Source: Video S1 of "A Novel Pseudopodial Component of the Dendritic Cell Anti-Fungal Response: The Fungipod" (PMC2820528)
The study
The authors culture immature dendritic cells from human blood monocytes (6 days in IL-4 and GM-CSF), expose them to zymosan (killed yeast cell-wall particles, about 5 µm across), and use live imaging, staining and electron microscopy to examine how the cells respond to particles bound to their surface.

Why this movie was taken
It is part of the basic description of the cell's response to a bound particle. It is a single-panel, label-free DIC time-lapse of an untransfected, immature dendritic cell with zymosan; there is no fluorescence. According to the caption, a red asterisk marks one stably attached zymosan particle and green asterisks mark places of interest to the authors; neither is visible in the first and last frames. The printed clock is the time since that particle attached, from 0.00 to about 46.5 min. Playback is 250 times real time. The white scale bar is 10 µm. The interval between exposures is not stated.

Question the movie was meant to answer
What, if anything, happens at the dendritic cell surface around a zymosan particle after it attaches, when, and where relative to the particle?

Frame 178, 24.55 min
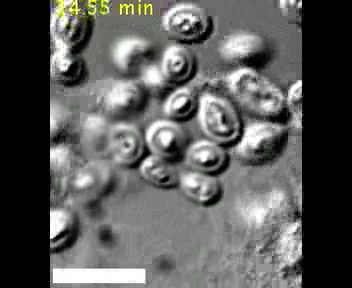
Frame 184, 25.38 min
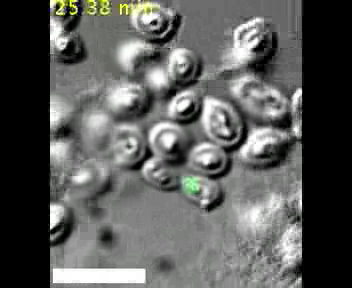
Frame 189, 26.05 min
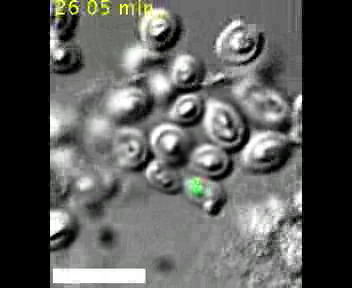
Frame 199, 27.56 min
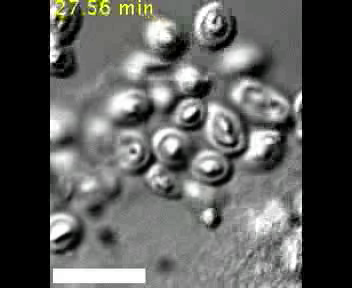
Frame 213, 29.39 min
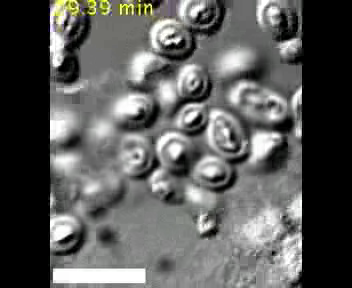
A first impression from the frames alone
Three particles change at different times but at nearly the same depth in the lamella. Seen (rough contact-sheet estimates): the marked particle starts changing near 24 min, the partner near 30 min and the third near 43.5 min. At onset all three lie within about 1 µm of the same depth from the outer edge, roughly 12 µm behind where the lamella's edge lay. The partner has been present about as long as the marked particle, and the third arrived near 7.7 min, so dwell times differ (roughly 24, 30 and 36 min) more than depth does. The adjacent large central particle has not reached this depth and keeps its outline. Inference: arrival at a lamella zone with different actin or organelle supply may license the response, with rearward transport acting as the timer. Three particles in one cell cannot establish the rule, and the particle nearest the cell body on the far flank changes after a shorter stay.

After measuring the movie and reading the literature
No sharp trigger depth for fungipod onset
Two yeast particles riding inward on one dendritic cell start to provoke protrusions about five minutes apart, at different distances from the cell edge, and a third particle crosses both places without visibly reacting, so a sharp trigger depth is not supported.

Tests the claim needs: three real onsets, equal depths, no passage of that depth without response, and repetition in other cells. The first is met for 2 of 3 particles, the second and third come out against the claim, and the last cannot be done: 0 of 2 other movies opened support it, and one of those has no onset.

The marked particle and its partner are carried inward and each acquires a bright protrusion on its inner side. Leaving out frames with drawn asterisks, their appearance changes by 0.28 and 0.22 over 30 frames, against at most 0.095 in four neighbours and 0.049 in the third particle. My first version of this test was inflated by the asterisks. The partner's change is gradual, so its start is uncertain by about 2.5 min.

The third event is doubtful. Its lower rim fades over about 40-44 min as granular cytoplasm and the first particle's distorted surroundings reach it, without a protrusion of its own. A slow early response is not excluded.

From a hand-traced early margin the depths are about 9, 6.5 and 10 µm. With errors allowed for, the span is 2.1-4.9 µm and is 1 µm or less in 0.15% of trials. The marked pair alone differ by 2.5 µm (1.0-3.9), which leaves 5% within 1 µm. Near-vertical straight axes bring the span close to 1 µm, but the edge curves down at left.

One test needs no margin. At 35.1 min the third particle lies 0.13 µm from where the marked one began to change and is intact. It had passed the partner's onset depth at 27.6 min. Against my reading, its disputed change comes only 1.0-1.5 µm beyond that spot. This excludes a sharp sufficient place, not a broad permissive region.

The dwell contrast also shrinks. The partner reached the lamella at about 4-5 min, so both clear responders waited about 24-25 min. Two neighbours stayed 36 min or more, at shallower depth, without a fungipod. In Video S2 one nascent fungipod serves a particle at the visible border, although hidden lamella may extend beyond it.

The best reading is a variable delay on each particle, superposed on shared inward drift; the cause of the delay is untested. The paper reports 78±57 min and 21.6% of bound particles, scattered widely, and suggests a critical contact area. I found no positional analysis in the text and figures examined. The claim holds for one cluster on one cell at most, and as stated it does not survive measurement.

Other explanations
1. Sharp depth zone, transport as timer (about 4%). For: R near M's spot at its change. Against: P about 2.5 µm shallower; R intact at M's spot (1 of 1 testable passage).
2. Soft permissive inner region several µm wide (about 15%). For: C and L shallow and silent; R's 1.0-1.5 µm offset; Fig. S1A. Against: confounded with time; a far-flank particle changes after a shorter stay (may be ruffling or defocus); Video S2 border case.
3. Arrival of granular cytoplasm (about 5% for M and P; about 60% for R's changed outline). For: granules reach R. Against: P changes over clear lamella.
4. Fixed time since seating. For: about 24 and 25 min. Against: C and L, on the cell 36 min or more, no fungipod; paper's scatter. Overlaps the best explanation.
5. Spread from M to neighbour P: fits the order, untested.
6. Artefact: drawn asterisks and compression inflated my first measure; the protrusions themselves are visible without them. Focus may contribute to R.

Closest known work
PMC2820528 (opened, source): same movie and event, variable delays, contact-area hypothesis; differs in having no positional analysis. It is the only paper opened. PMC3791455 (not opened, search abstract only): macrophage lamellipodium protrudes locally under a filopodium-held bacterium; different cell, particle and structure. Five searches gave nothing on fungipod onset v distance from margin; limited to openly licensed titles and abstracts. What is left as new: only an untested soft positional bias.

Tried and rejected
Unmasked appearance drop: contaminated by asterisks, replaced. Masked run's P drop of 0.672: follows tracker failure near frame 227, discarded. Fixed 0.9 threshold: L, D, U also cross (31.5, 33.2, 29.8 min). 15-frame drop: cannot tell P from L or D once colour is removed, so its silence on R is weak evidence. Texture contours for the granular boundary: contaminated by particles, qualitative only. Tracks before settling (about frames 60-75) invalid for R, C, L, D, U. Tests that cannot be run here: later margin (hidden by particles), many-particle depth v dwell, placing particles inward.

